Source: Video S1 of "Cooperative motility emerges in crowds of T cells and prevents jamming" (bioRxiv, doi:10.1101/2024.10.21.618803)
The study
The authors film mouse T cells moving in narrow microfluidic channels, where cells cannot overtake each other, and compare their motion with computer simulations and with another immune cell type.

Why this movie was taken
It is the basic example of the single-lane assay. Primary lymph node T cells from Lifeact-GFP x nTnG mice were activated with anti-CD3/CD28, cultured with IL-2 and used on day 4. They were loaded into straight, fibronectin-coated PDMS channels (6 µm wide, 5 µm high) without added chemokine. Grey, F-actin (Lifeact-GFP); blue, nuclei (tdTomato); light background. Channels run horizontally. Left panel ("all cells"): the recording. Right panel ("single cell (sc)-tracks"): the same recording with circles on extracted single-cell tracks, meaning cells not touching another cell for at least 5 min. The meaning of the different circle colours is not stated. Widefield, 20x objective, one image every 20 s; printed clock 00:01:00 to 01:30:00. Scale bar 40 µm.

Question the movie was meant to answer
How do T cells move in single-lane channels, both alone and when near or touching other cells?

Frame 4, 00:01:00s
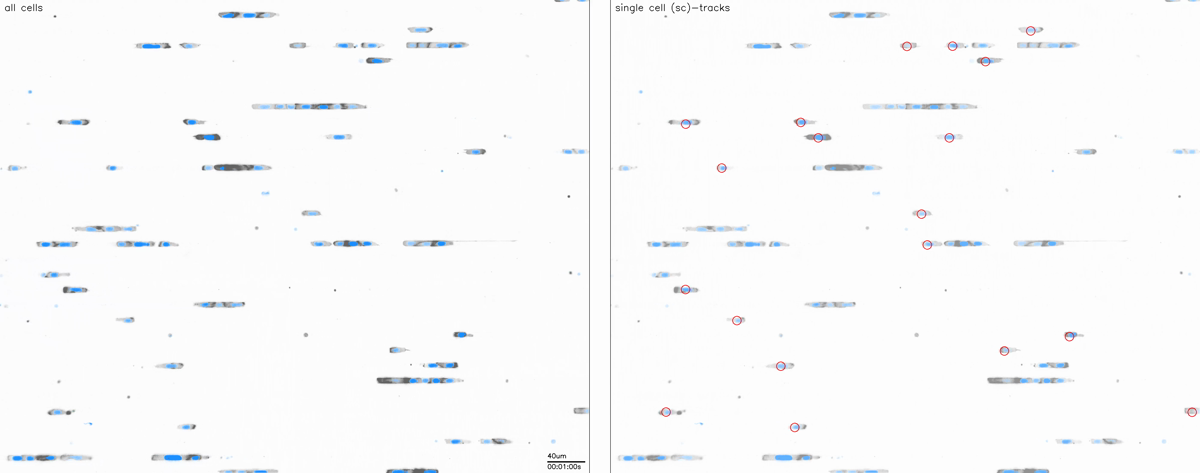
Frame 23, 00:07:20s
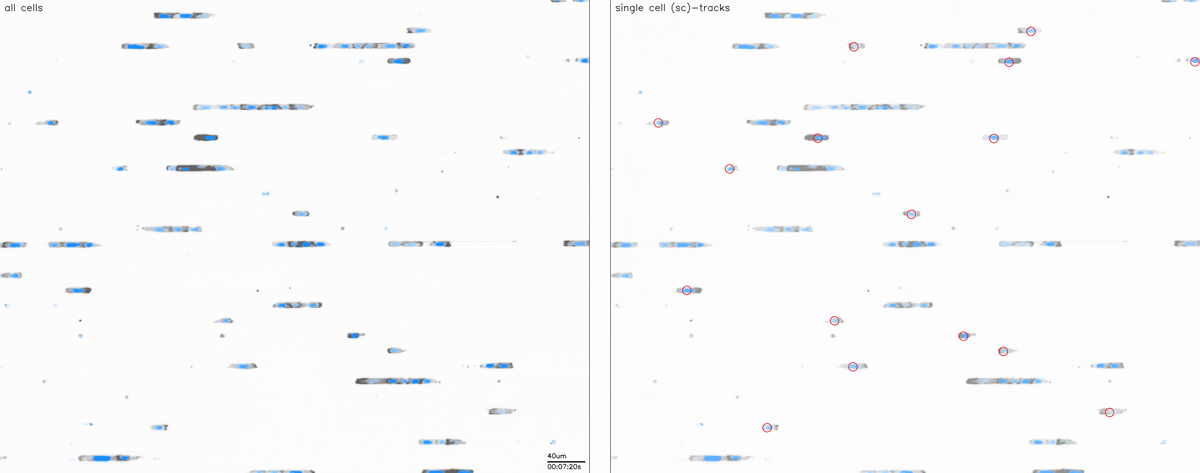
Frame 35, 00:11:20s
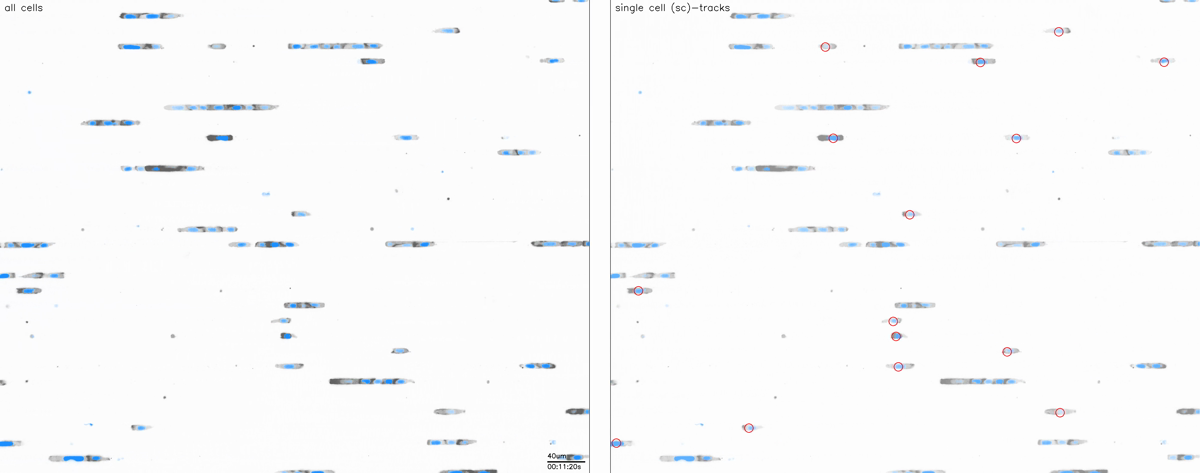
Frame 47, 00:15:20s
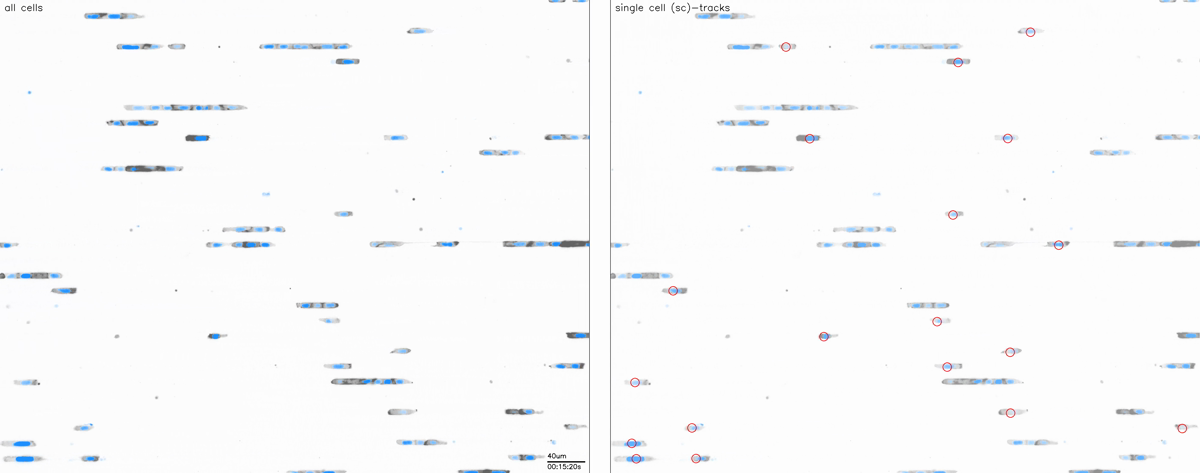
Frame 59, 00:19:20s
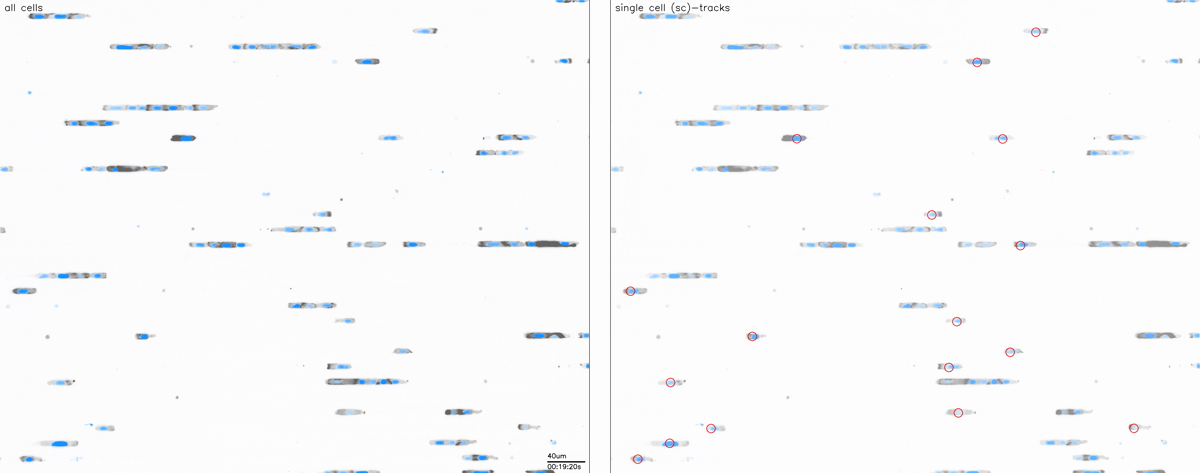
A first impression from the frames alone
Lone T cells reverse rhythmically, each with its own fairly steady period. Seen: at least five lone cells swing back and forth for most of the recording with no visible contact. My notes put the periods at about 5.3, 7.4 and 8.9 min, varying by about 0.5 min. Random repolarisation would give broadly spread run times, so a narrow spread points to an oscillator. Known: cancer cells on short fibronectin lanes shuttle, but they turn at the lane ends (PMC7153896), which these cells lack. Inference: an internal polarity loop (actin/Rac/Cdc42 against myosin II) with delayed negative feedback, or a cell working against elastic or hydraulic resistance in its lane.

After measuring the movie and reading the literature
Some lone T cells reverse like clockwork
In one movie of mouse T cells in narrow channels, 7 of 26 long-tracked cells that touched no other cell swapped front and rear far more regularly than random turning predicts, the four steadiest with full cycles of about 5 to 9 minutes; what drives the rhythm is untested.

Untested first: the cause. There is no inhibitor, polarity reporter or one-cell-per-lane control, and no second T-cell movie long enough, so this is one movie of one culture.

What is seen is solid. Solitary T cells in open lanes trace near-sinusoidal paths for up to 90 minutes while stuck debris stays straight. The four steadiest have full cycles of 9.0, 7.7, 7.4 and 5.3 min with a spread of 0.5-0.6 min, stable between the two halves of each track. Seven of 26 long tracks fall below a run-time CV of 0.35; random reversals with the same speeds and run lengths would give 0.08 on average and never more than 1 in 300 repeats. The other 19 are not regular: some run straight, and several turn often but irregularly. One of the seven lies in a crowded lane. Because oscillators stay in view, 7 of 26 overstates how common they are.

The reversals involve true polarity exchange: actin cap and tail swap ends. The order matters. The old cap starts to fade about a minute before the nucleus turns, which suits an internal timer. But the cap balance flips only 0.3-1.3 min after the turn, and in the 9-min cell slowing starts while the old cap is full, which suits a load pushing back.

An internal oscillator remains the best reading (about 55%): periods differ between lanes, several cells keep rhythm while drifting, and two have no visible lane neighbour. Coupling to fluid or elastic load is the main rival (about 27%): debris follows cells in some lanes and not others, and two cells have rather fixed turning points. The period-length trend rests on seven chosen cells.

Neutrophils measured alike are mostly irregular (median CV 0.70), with 2 of 19 frequent turners regular.

The paper reports stopping and turning as heterogeneity and plots a pooled time-to-turn curve. Its early fall is compatible with oscillators plus runners, though a 5-min track rule may shape it. Figures 1-6 and S1 show no rhythm. The nearest opened paper, PMC7153896, has cancer cells shuttling between lane ends and cites boundary-free oscillation after microtubule or zyxin loss. What is left as new is the regular, minute-scale form in unperturbed primary T cells. Next: per-cell run-time statistics in all nine movies.

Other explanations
1. Hydraulic or elastic load acting back on polarity: about 27%. For: debris moves with cells in some lanes (y62 r=0.90, slope 1.07, 57 frames; y428 r=0.64, slope 1.04, about 196 um from the group); slowing before the cap fades (y31) and late cap switch; stable turning points in two cells. Against: y367 debris r=-0.05, other y62 debris r=0.28, only 4 of 15 debris-cell pairs above 0.5 though same-lane median 0.42 exceeds 0.02 for other lanes; two cells sharing y352 r=-0.05.
2. Fixed obstacle or tether: about 5%. Against: drifting centres in y62, y138, y291. Not excluded for y215, y352, y367.
3. Self-deposited trail or substrate memory: about 6%, not tested.
4. Passive carriage by oscillating flow or an off-screen cell: about 5%. Against: caps and tails swap each half-cycle, lanes differ. The cap lag weakens this rejection a little.
5. Random walk plus selection of the best tracks: under 2%; 7 observed against 0.08 expected, maximum 1 in 300. It remains adequate for y169, y230 and y443.

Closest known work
Nearest opened: PMC7153896, quasi-periodic MDA-MB-231 migration on short fibronectin microlanes. Same: whole-cell shuttling with repolarisation. Differs: turns at lane ends, period set by lane length, hours, adhesive cancer cells. Its introduction cites oscillation on linear microlanes after microtubule depolymerisation or zyxin depletion (originals not found or opened), so boundary-free shuttling is already known.
PMC5436877 (opened): model and data for persistent, random and oscillatory melanoma cells on fibronectin posts; same classes, lamellipod antiphase rather than whole-cell shuttling.
PMC4262208 (opened): Dictyostelium in channels; periodic protrusions, unidirectional, reversal on collision.
PMC6510777 and PMC8595366: opened by keyword, no hits for oscillation or periodicity (T cells in dense channels; HL60 repolarisation).
Abstracts only: PMC10014943, PMC8666840, PMC10553818.
Left as new: regular, minute-scale whole-cell reversal in unperturbed primary T cells in open channels, in one movie.

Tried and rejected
Drift or spliced frames. Right-panel circle tracking missed lanes with differently coloured circles, so left-panel nuclei were tracked. Universal hydraulic locking: mixed. Actin switching before the turn: not found, the cap asymmetry flips after it. Rhythm in multi-cell groups: weaker, run CV 0.25-0.53 in five groups, above 1 in two trains. Not run because the data are absent: other T-cell movies, one cell per lane, inhibitors.

